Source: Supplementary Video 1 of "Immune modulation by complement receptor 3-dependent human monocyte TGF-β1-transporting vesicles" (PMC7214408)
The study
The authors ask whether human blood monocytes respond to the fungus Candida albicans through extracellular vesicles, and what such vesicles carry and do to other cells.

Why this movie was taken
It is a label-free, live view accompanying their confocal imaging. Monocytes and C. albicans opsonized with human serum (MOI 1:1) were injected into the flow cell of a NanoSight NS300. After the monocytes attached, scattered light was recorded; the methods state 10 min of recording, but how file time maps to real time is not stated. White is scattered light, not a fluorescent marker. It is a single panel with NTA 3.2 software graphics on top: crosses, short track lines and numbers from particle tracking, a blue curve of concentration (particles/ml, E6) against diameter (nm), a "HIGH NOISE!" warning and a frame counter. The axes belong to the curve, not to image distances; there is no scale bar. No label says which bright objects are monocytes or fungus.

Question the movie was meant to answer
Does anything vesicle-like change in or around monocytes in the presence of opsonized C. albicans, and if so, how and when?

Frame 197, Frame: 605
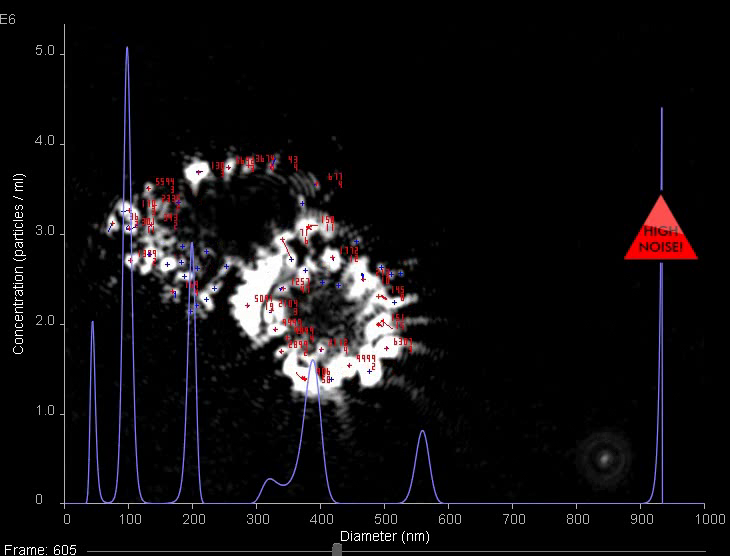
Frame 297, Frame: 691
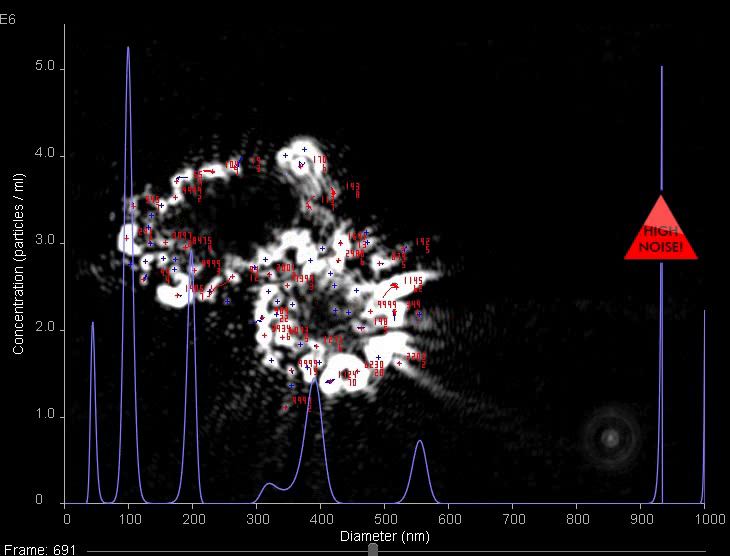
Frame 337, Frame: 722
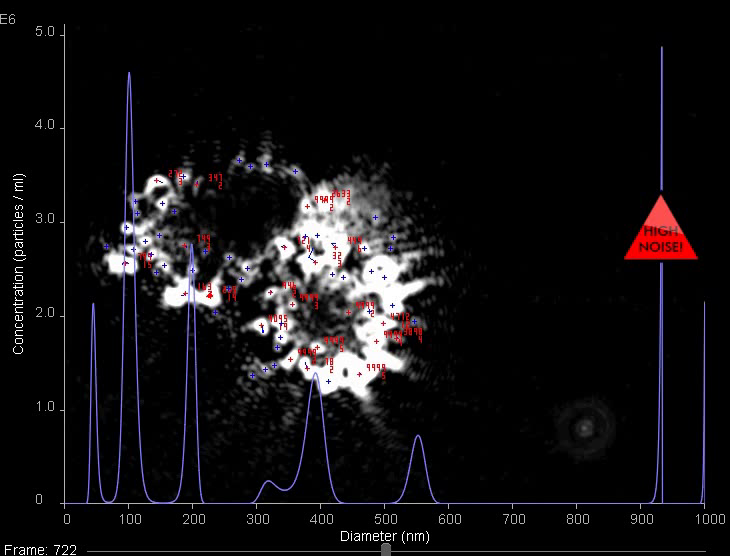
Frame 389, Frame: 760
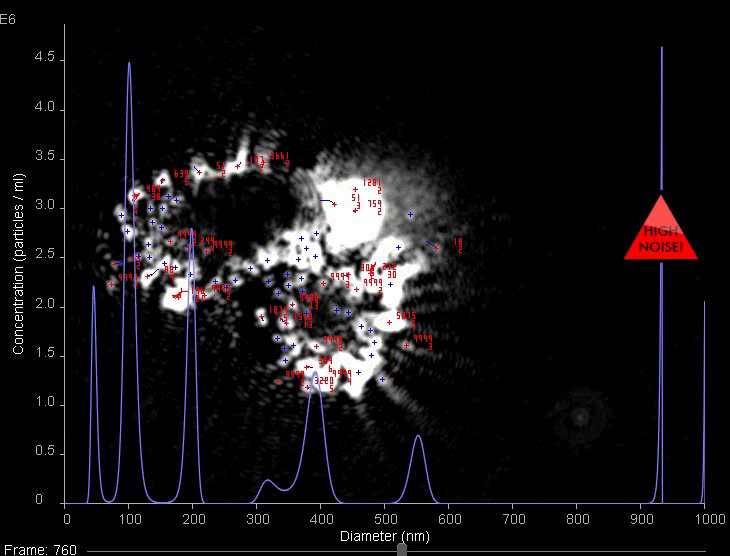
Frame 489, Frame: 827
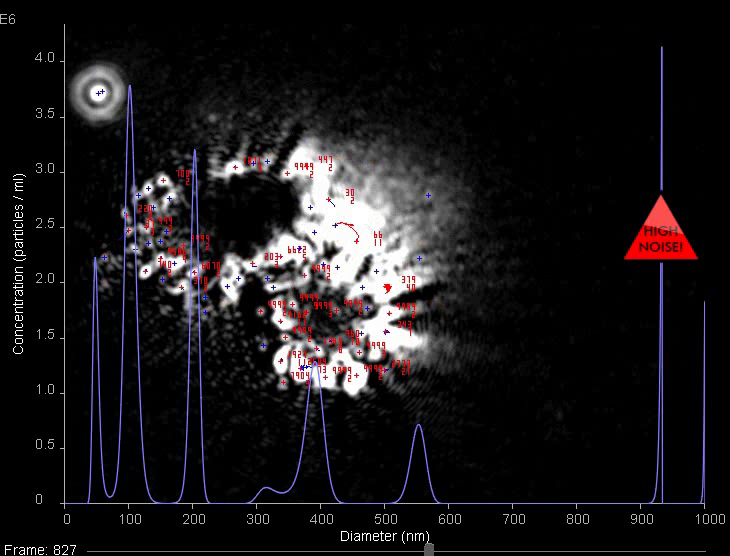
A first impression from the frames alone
Ordered sequence: the lower body's crescent breaks up, then contact mass and haze appear, then the lobe forms. Seen: a broad bright crescent on the lower body's neighbour-facing flank persists to clock 630. By 666 it has broken into granules, together with the abrupt change in this body's scattering. By 722 material has gathered at the contact and the haze is present. By 739-760 the saturated lobe stands on the upper body's flank. The earlier notes describe these as separate events; in order they look like a relay. Inference: the lower body's sudden change could have triggered release or moved material toward the contact. A small tilt of this body that exposed or redirected light is the simplest alternative.

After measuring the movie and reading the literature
Sudden scatter jump precedes neighbour's bright lobe, once
In the single unlabelled laser-scatter movie available, one of two touching bodies changes its scatter pattern within about a tenth of a second, its bright flank then recedes over a few seconds, and a bright lobe grows beside its neighbour; this order was seen once and nothing shows that the first event causes the later ones.

All of this rests on one pair of touching bodies, one sequence, one movie and no control. Nothing is labelled, so which body is monocyte or fungus, and whether any bright material is vesicles, is untested.

Something abrupt happens to the lower body. Its scatter pattern is almost frozen until file frame 223 and has been replaced by frame 226. This is the only one of 521 intervals with a correlation below 0.8 (0.52, median 0.927), and the upper body does not react. A camera, stage or laser jolt is therefore unlikely. The pattern then drifts for roughly 150 clock frames, though it was also somewhat loose at the start of the file.

The crescent's break-up is a second, slower event. At the jump the crescent brightens; it fades from clock 661, while the body's left edge recedes about 50 pixels by 760. Contact and lobe brighten next, between about 676 and 731. Averages over boxes put the lobe's onset first; a per-pixel map puts the contact first by some 15 frames. I cannot settle that order. Haze rises near 710, after the lobe has begun, against the first reader's order.

The causal relay is not supported. Its decisive tests (other pairs, uninfected control, calcium or membrane labels) cannot be run here. Those that can went mostly against it: no bright track crosses from crescent to contact, only 108 of 1,225 gap pixels fill, and the lobe has its own seed on the upper body's flank, joined to the contact only later. One of two lobe rises has no jump before it. For it: some contact pixels do brighten at the jump itself, and the coarse order holds. But contact material flickered beforehand.

The most economical account is a slip, tilt or sudden deformation of one body, then recession of its flank, with separate or loosely related growth at the contact. In-plane registration fails to restore the pattern (0.60 against 0.98); out-of-plane tilt is not excluded. A single motile cell is the main alternative.

The paper says only that the movie shows fast release. Figs 1c and 3d show one-sided vesicle signal on monocytes over minutes, plausible relatives of the lobe, but no jump or relay. The nearest published abrupt event is the cellular paroxysm of UV-exposed cells (PMC6458150). What is left as new is a single unexplained step, worth a look in many labelled pairs.

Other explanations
1. Relay: jump triggers release or pushes material to the contact (about 12%). For: jump, crescent loss, contact, lobe in that order by the per-pixel map; some contact pixels brighten at the jump; lobe onset about 57 clock frames later. Against: n=1, no track, gap stays unfilled, separate lobe seed, contact flicker beforehand. A lobe onset within 57 frames after a given event has about a 5% chance in 1,061 clock frames, before allowing for post-hoc choice (inference). 2. One motile cell withdrawing a flank while extending at the contact (about 18%). For: left-edge recession overlaps contact and lobe growth. Against: the lobe seed lies on the other body's flank. 3. A drifting ringed particle lands on the upper rim and seeds the lobe (about 6%). For: it reaches the rim by frames 274-280; a bright ringed object sits there at 295-313. Against: rim object and lobe seed are at separate places at 316-331. 4. Stress-linked cellular paroxysm (about 4%): speed and body-wide extent match, but no UV, and the touching body did not jump. Unlikely: stage or laser jolt (upper body unchanged); repeated frames (none at 223-229; duplicates elsewhere, e.g. 352/355). Saturation limits all intensity comparisons.

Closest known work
Nearest: PMC6458150 (opened, passages read), 'cellular paroxysm': label-free interference imaging of a cell-wide burst of motion within 35 ms after a near-static state, often synchronised between touching cells, tied to phosphatidylserine exposure and actin loss. Same: abrupt whole-body scatter event after a static phase. Differs: UV, transient burst, no neighbouring lobe; here the neighbour did not jump. Left as new: one such step in unlabelled C. albicans-exposed monocyte preparation, lasting pattern change, followed once by a lobe at the contact. PMC7214408 (source, passages read): general release only. PMC8975811 (opened, passages read): fast coherent-scatter imaging of mast-cell degranulation and macrophage cortex; no relay. PMC5233719 (opened, passages read): monocyte DNA traps with C. albicans over hours. Searches for cells in an NTA chamber or contact-triggered release gave no match in titles or openings.

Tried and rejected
Global jolt at 226: rejected. In-plane rigid motion: best 0.60. Transport from crescent to contact: not found. Detrended lagged correlations: 0.57 crescent-contact in the event window, but -0.52 crescent-lobe before any event and at most 0.25 in size later, so uninformative. Later crescent recovery (48 to about 155 by clock 1137-1242) while the lobe stayed high argues against lasting coupling, but the fixed box may then contain other material (detected left edge moves to x=225-258), so it is weak. Haze before lobe: not supported by onset. Real time: slider spans 618 px for about 1,498 frames, fitting a 60 s capture at about 25 fps (Methods for vesicle counting: 60 s, 24 fps); so clock 632-760 is about 5 s, an inference.

